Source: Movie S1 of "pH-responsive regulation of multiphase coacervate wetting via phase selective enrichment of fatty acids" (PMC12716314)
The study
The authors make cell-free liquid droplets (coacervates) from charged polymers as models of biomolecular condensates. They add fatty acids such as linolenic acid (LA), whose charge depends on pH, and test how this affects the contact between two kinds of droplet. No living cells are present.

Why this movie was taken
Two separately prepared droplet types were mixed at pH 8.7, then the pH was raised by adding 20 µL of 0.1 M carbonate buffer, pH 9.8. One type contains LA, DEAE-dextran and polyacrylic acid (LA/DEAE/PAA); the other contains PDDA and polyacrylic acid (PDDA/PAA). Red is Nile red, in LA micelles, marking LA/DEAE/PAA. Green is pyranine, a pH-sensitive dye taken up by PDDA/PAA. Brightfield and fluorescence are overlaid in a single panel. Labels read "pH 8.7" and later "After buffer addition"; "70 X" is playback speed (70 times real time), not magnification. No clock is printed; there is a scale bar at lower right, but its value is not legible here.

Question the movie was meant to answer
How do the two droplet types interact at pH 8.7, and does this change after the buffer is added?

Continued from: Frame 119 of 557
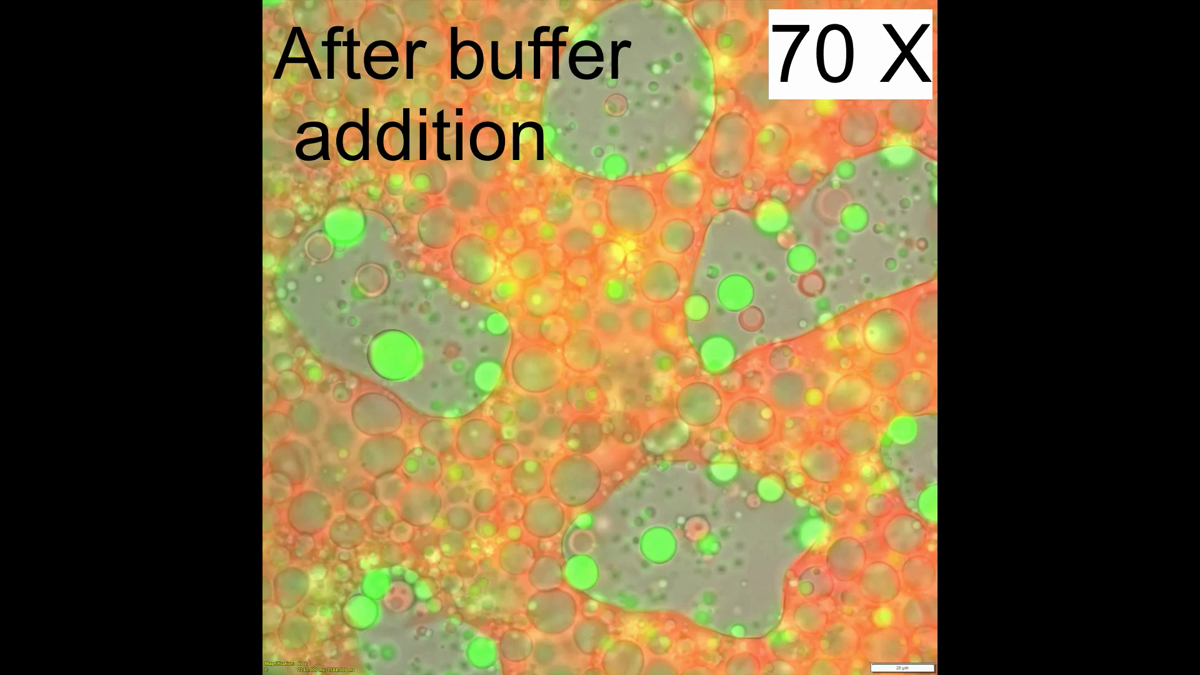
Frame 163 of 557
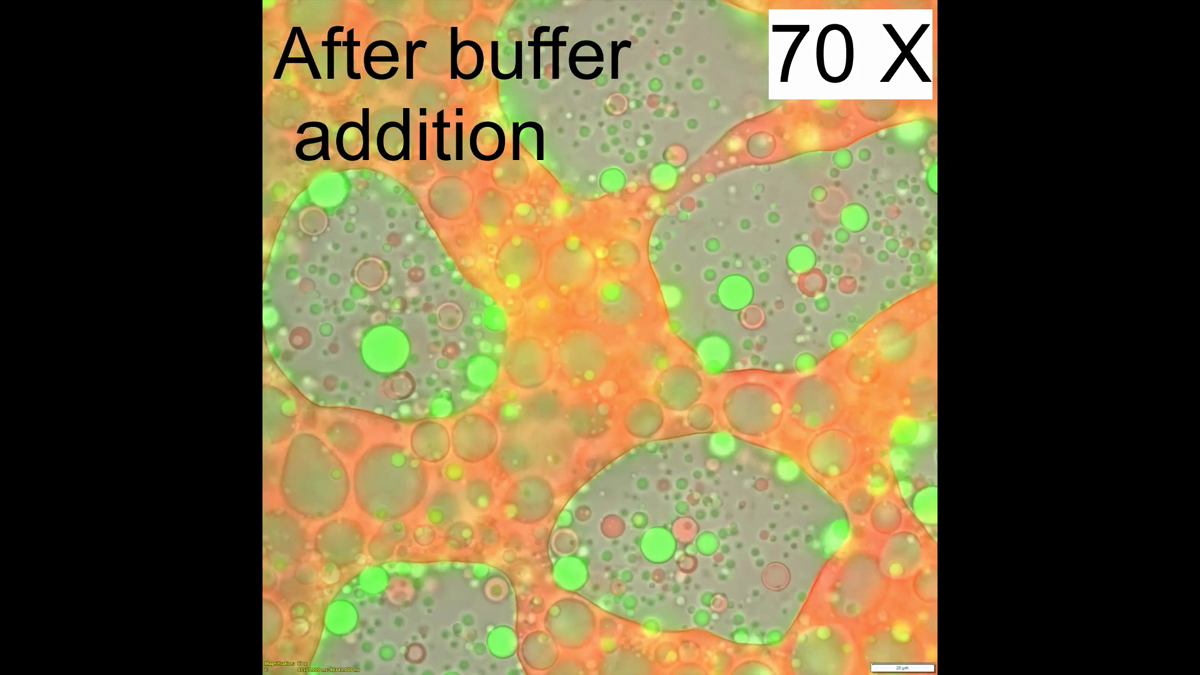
After the buffer, LA/DEAE/PAA is pulling back into thicker-looking bands over about 1.5 min, while the water lakes widen and round out. Its crowded vacuoles become fewer and larger, so they are probably fusing and draining into the lakes. This looks like relaxation of an already vacuolated phase rather than fresh vacuole formation. Dewetting from the glass, or partial dissolution as linolenic acid and DEAE lose their charge balance, could also shrink its area. Between the two upper lakes, LA thins to a narrow bridge that holds.

PDDA/PAA remains immiscible, and one droplet moves toward exposure. Below the top lake, a vacuole vanishes between two exposures, and a PDDA/PAA droplet beside it, first blurred and overlapped by LA, ends up round and largely exposed on the lake border. Several large droplets travel with the receding LA border, as expected if they are held there by partial wetting, while free ones in the lakes hardly move. Another border droplet instead comes to overlap LA and ends within the bridge, so the traffic is not all one way. Small PDDA/PAA droplets and ring-like LA droplets multiply in the lakes, through settling or release from LA.

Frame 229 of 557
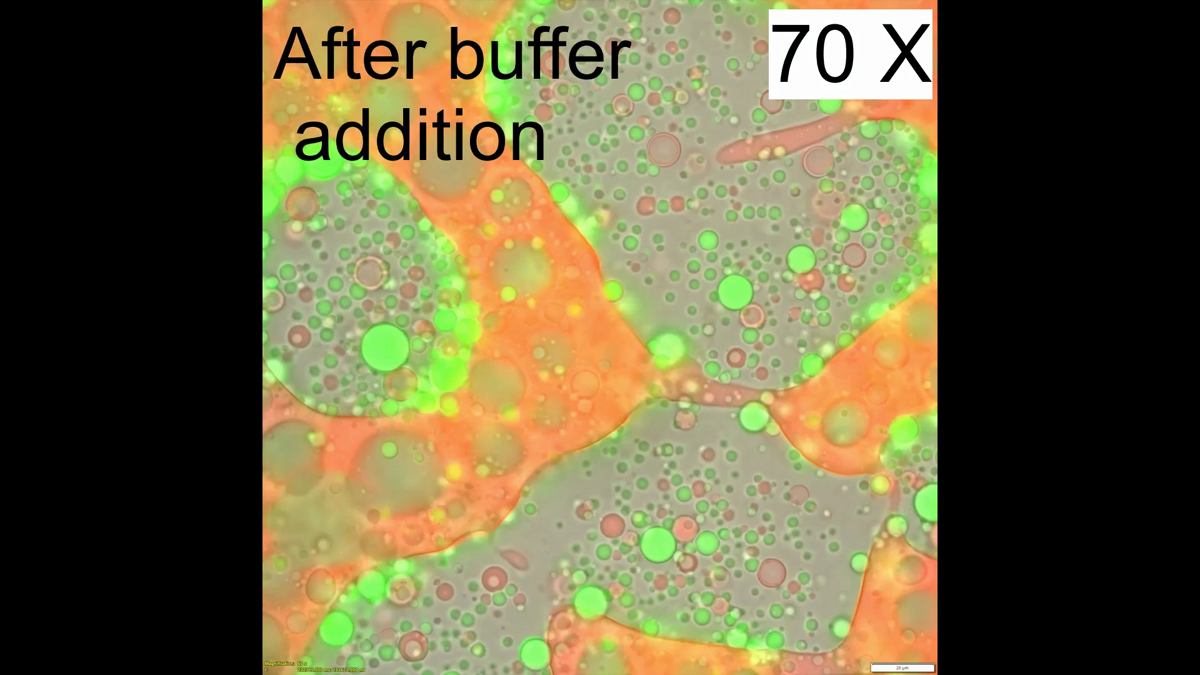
LA/DEAE/PAA is breaking from a connected network into separate thick bodies as interfacial tension thins its bridges. The bridge between the two upper lakes, which had held, snaps and leaves a blunt finger that retracts only slowly, so viscosity or glass adhesion still resists. The wall between the two lower lakes then ruptures, leaving a small elongated fragment, while a new thin bridge forms near the centre after a large vacuole there is lost, probably by draining. Other vacuoles fuse, supporting relaxation over fresh vacuole formation.

PDDA/PAA is not being engulfed generally. Where LA advances into the left lake, PDDA/PAA droplets pile up ahead of it and are pushed along. On the opposite side, a droplet initially within the LA outline stays put as the border retreats, ending at the edge, partly exposed. This suggests weakened wetting by LA, although the droplet could have lain beneath it. Many droplets still cling to borders, so adhesion persists. Small PDDA/PAA droplets in the lakes grow larger and more distinct, through fusion or settling.

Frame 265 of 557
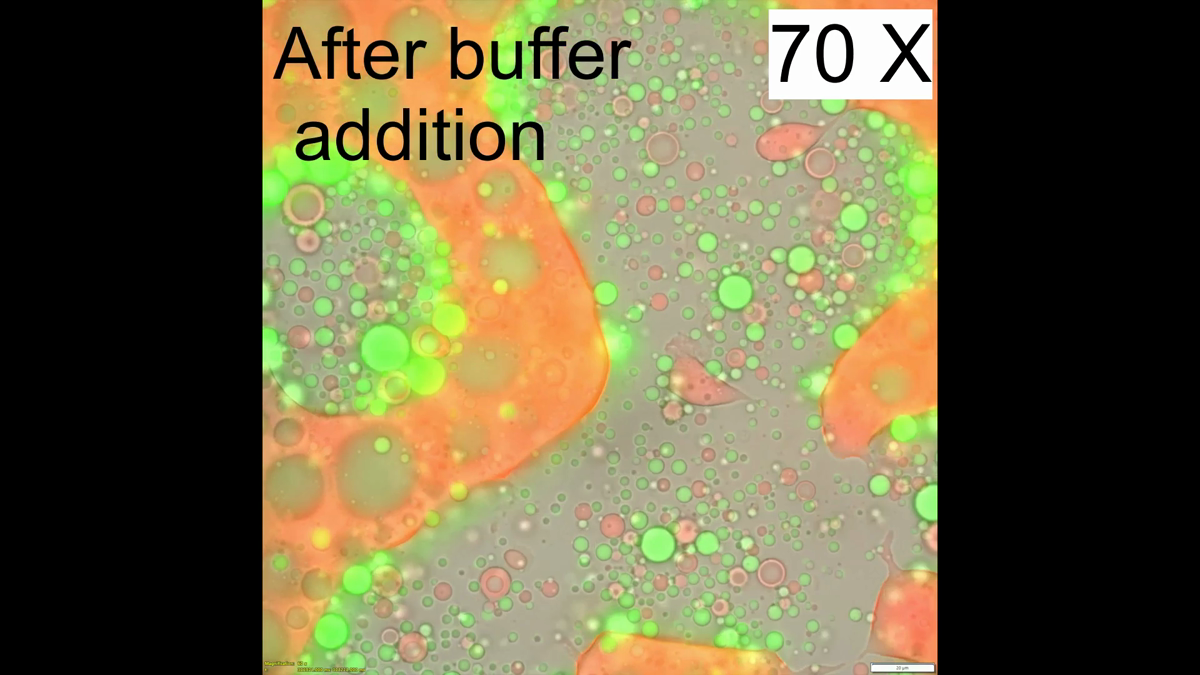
The LA/DEAE/PAA network is now breaking into isolated, rounding bodies. The central bridge detaches first from the large left body, then its thread to the right body snaps, stranding a teardrop between lakes that have joined. The finger in the upper lake pinches off as a spindle instead of retracting fully, and a thin strand linking the two right-hand bodies also breaks. The large body's pointed corner pulls back into a smooth curve within this interval, while the fragments keep their tails, probably because they are thin and pinned to the glass. Inside the large body, an irregular pyranine-bearing pocket closes early, probably by draining, and other vacuoles persist.

PDDA/PAA stays immiscible. The droplets crowded along the left lake fuse into fewer, larger ones that look partly covered by advancing LA. On the retreating side, border droplets end largely exposed yet still attached, and free droplets hardly move. Contact therefore looks like partial wetting, neither general engulfment nor full separation.

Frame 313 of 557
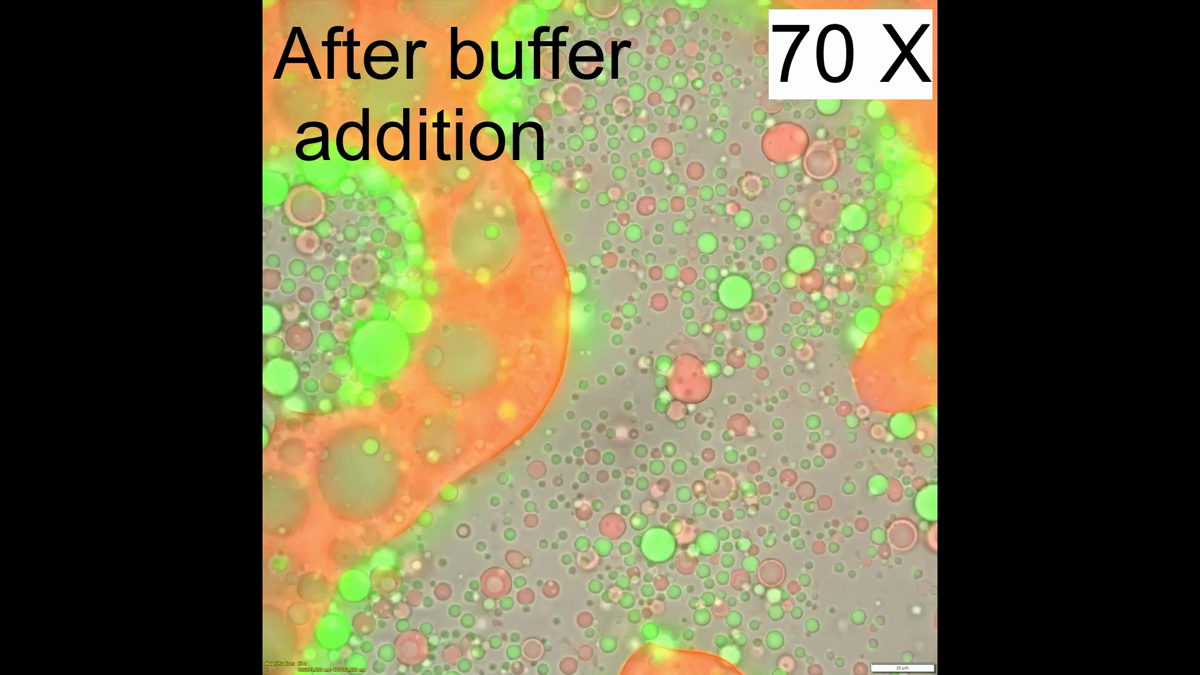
LA/DEAE/PAA has gone from breaking up to rounding up, as interfacial tension pulls each isolated body toward its smallest surface. Both stranded fragments lose their tails and become round, so any pinning to the glass was only temporary. The right body's finger retracts, and the large body's border recedes into a smooth arc. Inside that body, two vacuoles appear to fuse into a teardrop not yet relaxed. A hollow LA droplet at the left lake joins it, and its core probably becomes the small vacuole beside a larger one.

PDDA/PAA fuses only with itself: the largest droplet in the left lake grows by taking in its neighbour. Droplets travel with the retreating LA borders, and small ones sit around the newly round central fragment, exposed to water. This strengthens the case for partial wetting: adhesion persists without general engulfment or release. Fine droplets in the lake become more numerous, probably by settling, though focus also shifted.

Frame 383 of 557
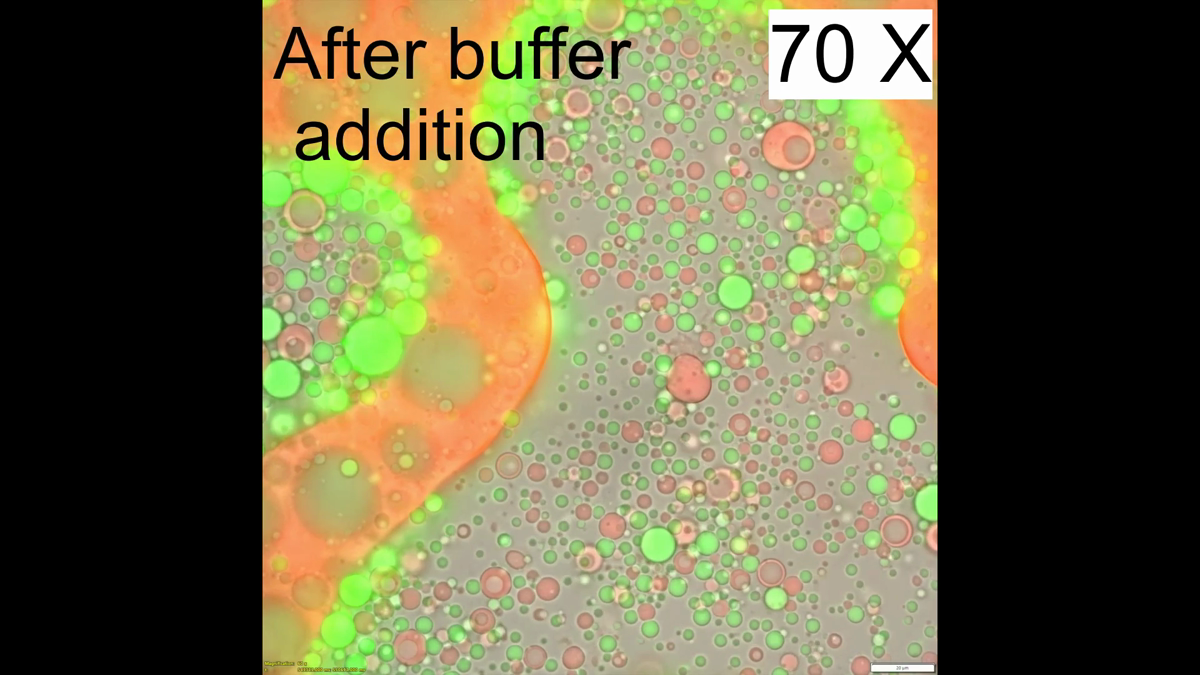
LA/DEAE/PAA keeps losing trapped water and contracting, and this carries some enclosed PDDA/PAA to its surface. The teardrop vacuole collapses early, probably by draining, and leaves a string of four PDDA/PAA droplets within the LA band, which soon fuse into two. The two drift together toward the left lake, farther than the opposite border recedes. The larger reaches the lake border first and joins the crowd there, then the second arrives. Another droplet stays nearly still while the LA border retreats across it, ending partly exposed. Weaker wetting by LA could favour these exits, but flow from the collapse and contraction may simply carry the droplets, and their depth is unknown.

The right LA body retracts, keeping many PDDA/PAA droplets at its border but leaving a large one behind in the lake, so adhesion persists but is not universal. LA still fuses selectively: a hollow droplet joins its solid neighbour, its core apparently becoming an off-centre vacuole, and the product rounds up. Emergence is now visible locally, with no general separation.

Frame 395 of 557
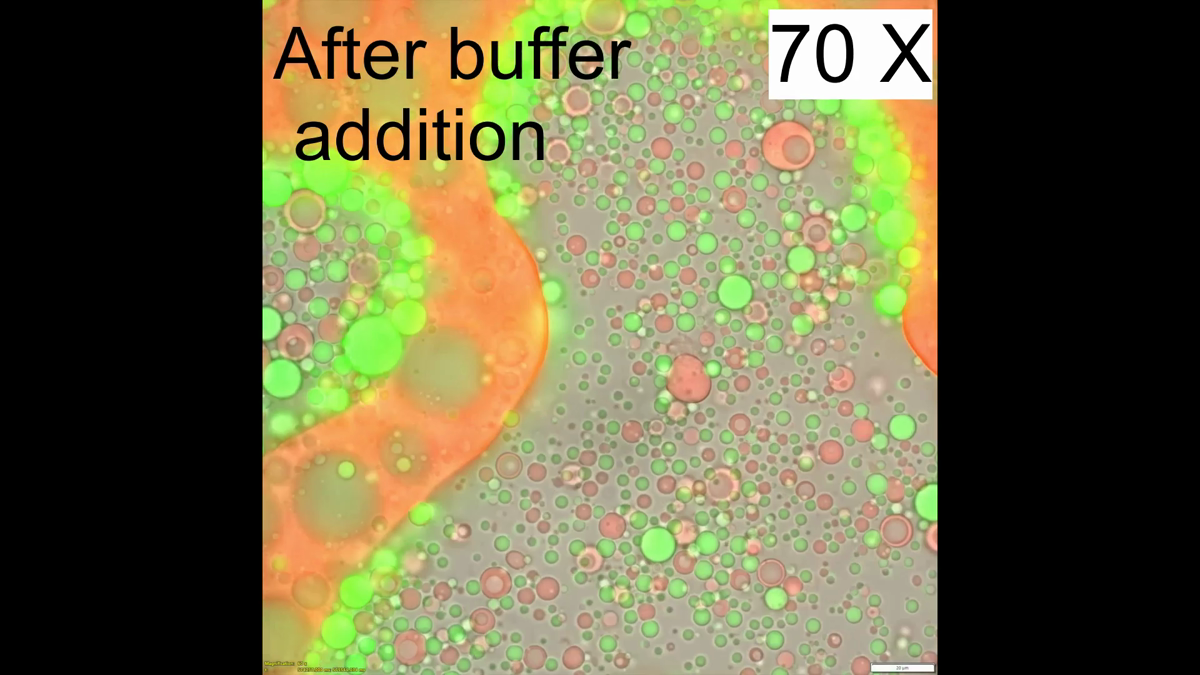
Both condensates keep fusing only with their own kind, while the LA/DEAE/PAA phase still sheds trapped water. Near the right LA body, a thin-walled hollow LA droplet stays large and dim, then abruptly becomes smaller and sharper, with a Nile red crescent where a small LA neighbour had touched it. It ends as a thick-walled ring around a smaller core. Fusion probably supplied LA to the wall, but the overall shrinkage implies that the core also lost fluid, perhaps through a brief rupture. Settling into focus could exaggerate the change.

Beside that body, a free PDDA/PAA droplet moves outward, touches a droplet in the border crowd and merges with it. On the left body's lower border, an exposed PDDA/PAA droplet elongates and re-rounds, apparently after fusing with one just inside the LA outline. The LA borders recede only slightly, and most attached PDDA/PAA follows them. Embedded droplets may therefore also reach the surface by joining exposed ones, while adhesion to LA persists.

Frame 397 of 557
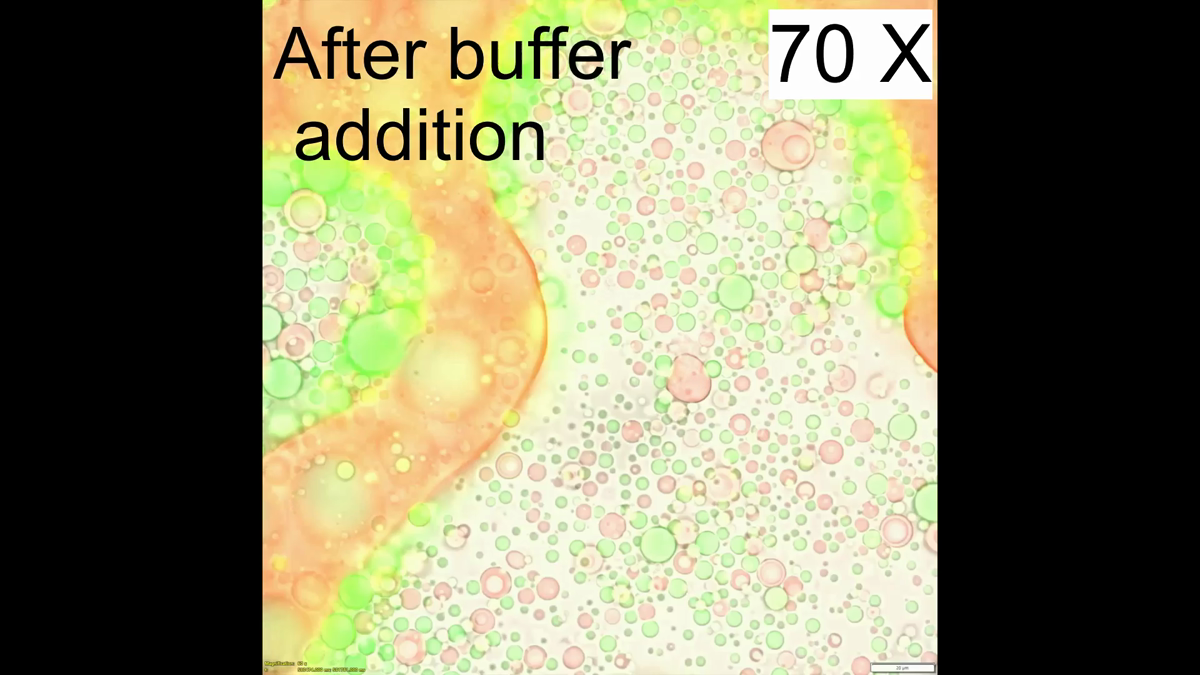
LA/DEAE/PAA holds its shape over this short step, and its enclosed compartments persist. In the lower part of the left body, the vacuole holding two PDDA/PAA droplets stays in place around them, only fainter because the whole overlay brightens, so this cargo remains sealed from the lake. The larger vacuoles nearby also persist. Near the right body, the recently shrunken hollow LA droplet now looks solid, perhaps because its core drained as the thickened wall closed in.

PDDA/PAA still joins only its own phase: in the left lake, the boundary between the largest droplet and its upper neighbour fades, leaving a shoulder, so fusion has begun but not yet rounded up. Border droplets remain attached and exposed, with no further separation or engulfment visible. The paler droplets and brighter vacuoles reflect the brightening, not a pH response.

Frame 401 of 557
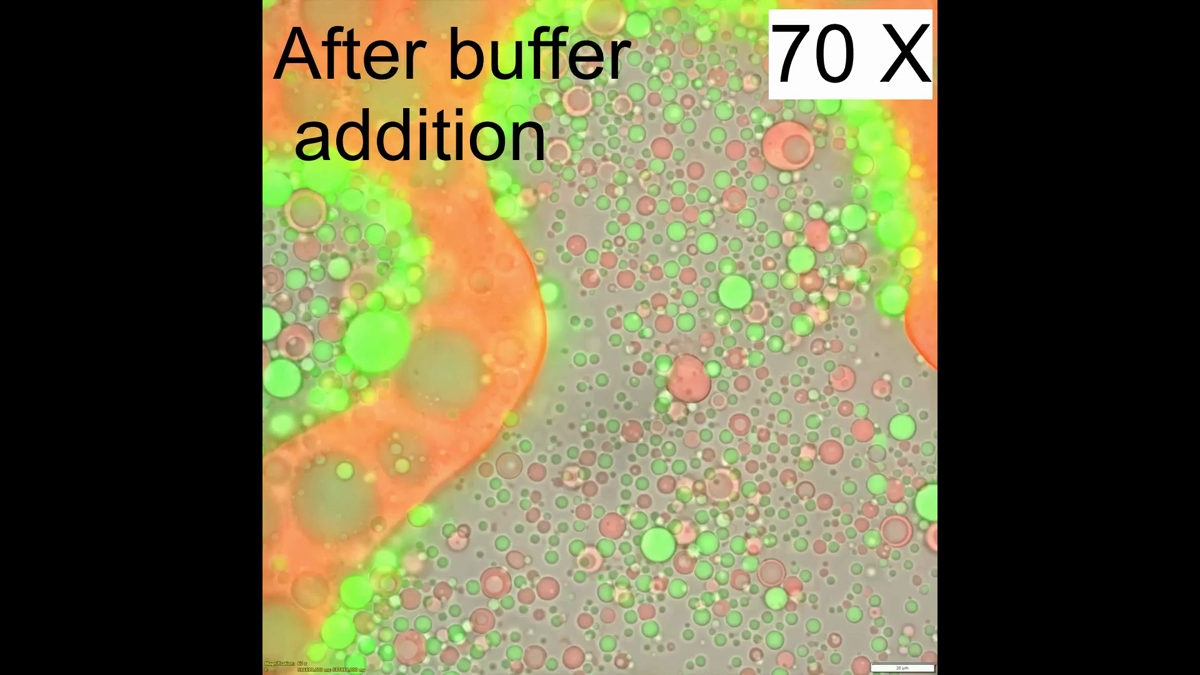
The large LA/DEAE/PAA bodies change little, but thin-walled hollow LA droplets around them are short-lived. In the left lake, the ring-like LA droplet above the crowd disappears between exposures, leaving only blurred Nile red around a PDDA/PAA droplet; its wall probably ruptured and retracted, although it may have moved out of focus. In the lake near the right body, a pale, hollow LA droplet becomes smaller, sharper and richer in Nile red, either by draining and contracting or by settling into view. Inside the left body, the vacuole around two PDDA/PAA droplets stays intact, so watery compartments enclosed by thick LA last longer than these thin shells.

PDDA/PAA completes one fusion: the largest droplet in the left lake loses its upper shoulder and becomes smooth and round within about 6 s, so this phase relaxes quickly. PDDA/PAA droplets otherwise keep their positions at LA borders, with no new engulfment or release.

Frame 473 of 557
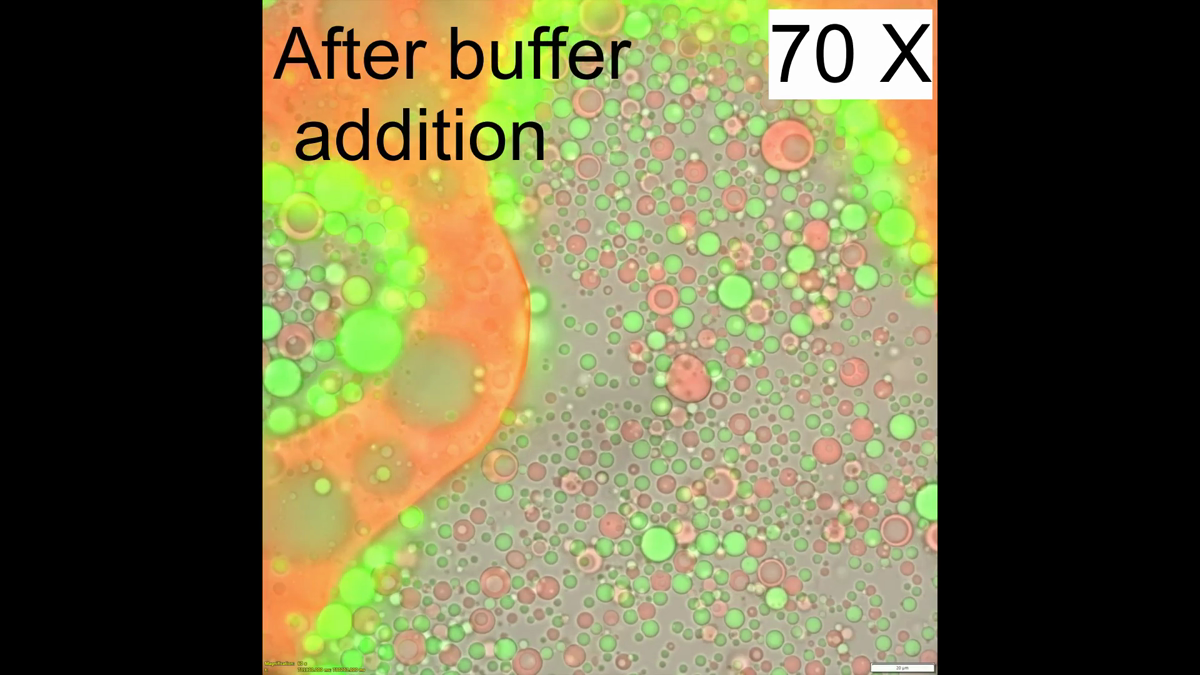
LA/DEAE/PAA keeps contracting and losing trapped water while its PDDA/PAA coat stays attached, so adhesion still outlasts the changes in shape. The right LA body withdraws until its bare border leaves view, and nearby PDDA/PAA droplets shift with it; the exposed droplets on the left body's bend likewise follow its receding edge. No general release or engulfment accompanies this.

Late in the interval, a vacuole low in the left LA body disappears, leaving continuous LA, probably because it drained. The neighbouring large vacuole shifts toward that place with its PDDA/PAA droplet still inside, as if the collapse drew LA inward. The other large vacuoles persist, so drainage is intermittent.

LA fusion also continues outside the bodies. A thin-walled hollow droplet beside the left body takes in a small LA neighbour, becoming thicker-walled and richer in Nile red around an off-centre core, and another in the left lake does much the same. Nearby PDDA/PAA droplets remain distinct, showing that the phases stay immiscible.

